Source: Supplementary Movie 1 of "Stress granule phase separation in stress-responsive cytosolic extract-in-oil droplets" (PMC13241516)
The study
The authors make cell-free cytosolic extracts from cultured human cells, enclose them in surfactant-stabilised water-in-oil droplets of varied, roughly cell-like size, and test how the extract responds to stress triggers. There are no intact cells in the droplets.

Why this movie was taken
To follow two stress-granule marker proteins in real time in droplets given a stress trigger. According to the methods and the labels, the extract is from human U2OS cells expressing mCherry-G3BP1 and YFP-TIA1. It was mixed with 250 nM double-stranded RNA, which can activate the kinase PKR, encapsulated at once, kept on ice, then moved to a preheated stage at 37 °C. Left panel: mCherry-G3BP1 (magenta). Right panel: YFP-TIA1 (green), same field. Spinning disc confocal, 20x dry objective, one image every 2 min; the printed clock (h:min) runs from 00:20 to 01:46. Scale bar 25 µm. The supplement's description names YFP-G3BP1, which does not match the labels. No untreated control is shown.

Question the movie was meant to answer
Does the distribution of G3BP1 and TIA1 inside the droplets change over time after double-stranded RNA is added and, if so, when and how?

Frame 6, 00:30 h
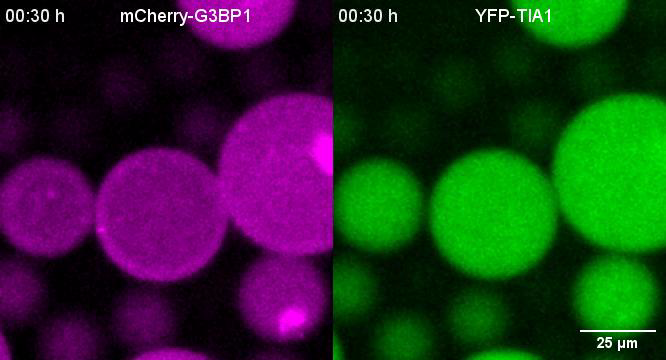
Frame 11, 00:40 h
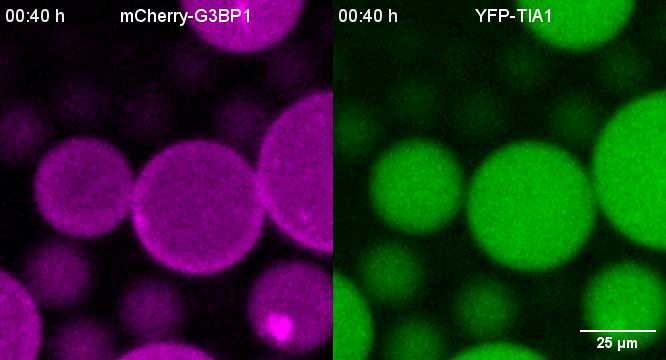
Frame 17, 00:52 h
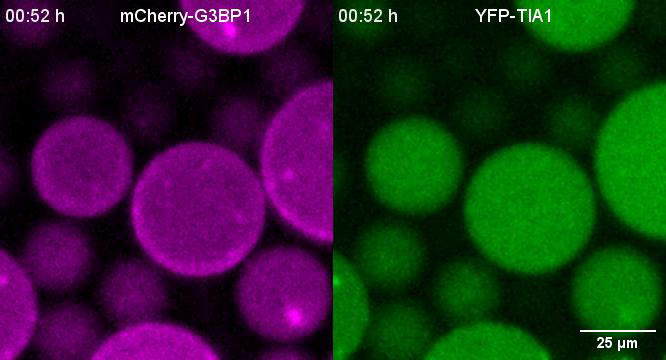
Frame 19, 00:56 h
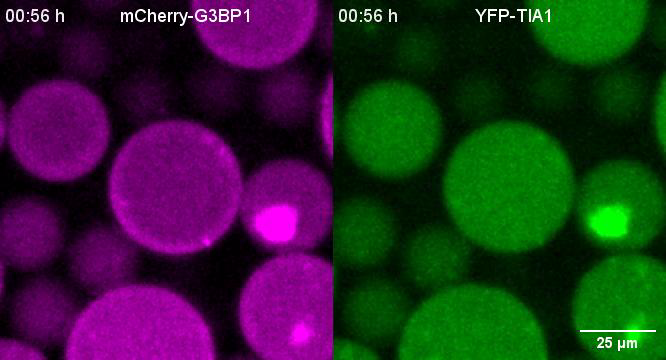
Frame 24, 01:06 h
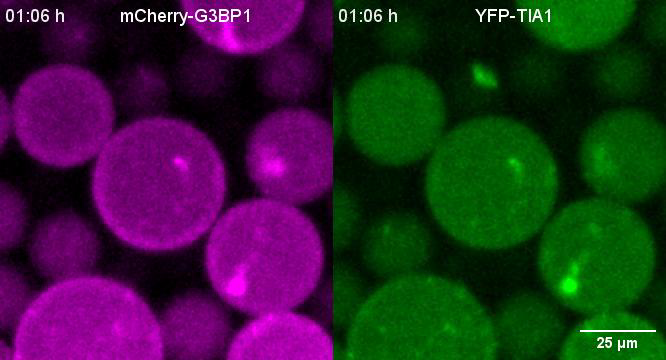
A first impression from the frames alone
A pre-existing G3BP1 body becomes permissive for TIA1 only after a delay. Frames: the mass is already strongly G3BP1-rich from frame 2, yet TIA1 barely exceeds the dissolved pool. TIA1 appears faintly at frame 12, clearly at frames 15-16, and strongly at frames 19-20 and 26-29. In the late views its TIA1 looks brighter in absolute terms than the dissolved pool did at the start, so fading of the surrounding pool alone cannot explain the gain. Its size shows no net growth. The gain overlaps the first paired specks elsewhere. Inference: dense G3BP1 is not enough to recruit TIA1. A later change, such as mRNA release, RNA entry or a change in TIA1 itself, opens the body to TIA1. This separates G3BP1 clustering from TIA1 recruitment inside one object and makes it a natural internal reporter of that change. Slow unaided TIA1 binding to an aggregate is the main alternative.

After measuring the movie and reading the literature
Old G3BP1 clump takes up TIA1 late
In one droplet of human cell extract, a clump of the stress protein G3BP1 seen from the second frame had almost no extra TIA1 until about 40 minutes on the clock and then gained it steadily; one of two other large clumps followed did the same about half an hour later, and the third left view too early to tell.

What cannot be tested comes first. There is no mock, PKR-inhibited or nuclease-treated movie of these two markers, no RNA probe and no z-stack, and the other movie has no TIA1. So the cause of what follows is open.

The droplets hold extract with labelled G3BP1, the main stress-granule scaffold, and TIA1, a partner. The reader said that one G3BP1 mass, present from frame 2, gains TIA1 only later. The pixels agree. Because its core is clipped and the scale bar hides part of it early, I masked the bar and compared pixels of equal, unclipped G3BP1 brightness. In frames 3-9 they carry -3 to +7 grey levels of extra TIA1, in frames 15-16 about 51, and in frames 19, 26 and 30 about 84-89. The relative TIA1/G3BP1 index stays within -0.07 to 0.05 until frame 10 and reaches 0.86-1.47 in frames 25-30, with no overlap between early and late frames. Bleaching cannot do this, since the pool fell from about 202 to 62 while the mass reached the display ceiling.

Two results qualify this. The bright area roughly triples over the same time, against the reader's 'no net growth', and area predicts the index beyond time (partial 0.53). Time predicts it much more strongly (partial 0.96; 0.95 using small-area frames only). Frame 14, badly blurred, falls back to background. New mixed material sticking to an old lump therefore remains as likely as the old lump becoming receptive.

Of three large masses that began TIA1-poor, two changed. The second, in the top droplet, was first seen near frame 17, so it is not shown to be old; it was mostly near zero until about 1:08 and mostly 0.2-0.6 later, with scatter. The third left view still weak. At 1:06 a body in a lower droplet was already near 1.4 while the top mass was near -0.1, which argues against optics or a shared onset.

A translation-arrest signal is plausible: the paper reports about one hour for dsRNA condensation, a need for RNA and even TIA1 in mock. General uptake is possible, since spiked CFP enters condensates, although spiked mScarlet does not.

The source paper uses this movie for timing only. Its Fig. 6a mock image has G3BP1 specks with nearly even TIA1. G3BP1-rich, TIA1-poor bodies are known in cells as RNase L-dependent bodies, and staged assembly is established. What is left is the late TIA1 gain within a followed body: real, modest, cause untested.

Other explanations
1. Accretion of new G3BP1-TIA1 material on an inert old aggregate. For: area about triples; index is linked to area beyond time (partial 0.53). Against, weakly: from frame 15 TIA1 covers 82-100% of the bright G3BP1 pixels and the two centroids lie within 2 px, and all brightness bins rise; a shell seen in projection could look the same. Not excluded, about 45%.
2. Slow unaided TIA1 or general protein uptake at 37 C, independent of dsRNA. For: spiked CFP also accumulates in condensates (Supp. Fig. 8e); no mock movie. Against: spiked mScarlet stays even in dsRNA condensates (Figs 3a, 7a); onsets differ by about 30 min in one field. About 30%; compatible with 1.
3. Focus only. For: frame 14 and other blurred frames read low. Against: small-area frames alone give rank correlation 0.95; frames without clipping differ (frames 7 and 10, 0.03-0.05; frame 23, 0.48). About 5%.
4. Pool bleaching unmasks a constant mass. Against: early excess near zero, late signal above the original pool. About 3%.
5. Display ceiling hides early TIA1. Against: 50-80 grey levels of headroom. About 3%.
6. Bleedthrough. Against: near-zero (top) and about 1.4 (lower droplet) ratios in the same frame 24. About 1%.
7. RNase L-dependent-body-like material. For: G3BP1-rich, TIA1-poor. Against: present by 0:22 and later gains TIA1. About 5%.

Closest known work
Nearest opened: PMC7008361 (TIA1 passages), RNase L-dependent bodies: G3BP1-rich, TIA1-poor after dsRNA in cells, sometimes formed from existing granules. Different: here the same TIA1-poor body later gains TIA1, in cell-free extract.
Source PMC13241516 (read in passages): pre-existing mRNPs as seeds; TIA1 condensates need G3BP1. Different: no within-object delay reported.
PMC5014549 (passages): stepwise granule assembly, core formation early; light microscopy could not order core and shell.
PMC13554387 (passages): separate seeds merge; G3BP1 and TIA1 treated as one early seed.
PMC13658236 (passages): G3BP1-seeded lysate condensates recruit clients in microdroplets; TIA1 timing not seen.
LEFT AS NEW: a followed G3BP1 mass going from no measurable TIA1 excess to strong TIA1 enrichment, with different onset in two droplets. Searches were limited to open titles and abstracts. PMC13361221 and PMC10592835: abstract openings only.

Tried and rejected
Panel shift at most 0.6 px. Plain averages over clipped area rejected in favour of matched-brightness bins and slopes. Automatic detection picked up droplet rims with false negative ratios, ignored by position; some late 'top' entries in a check (such as -0.53, -0.02, 0.02, 0.13) are neighbouring or rim objects, left in the listed test. Ring background failed for the top mass in frames 16 and 24-25. One pool sample at the top droplet (frame 10) lay on the edge. Shuffle null not computable in five frames. A single common onset for all droplets rejected (frame 24). 'No net growth' rejected.

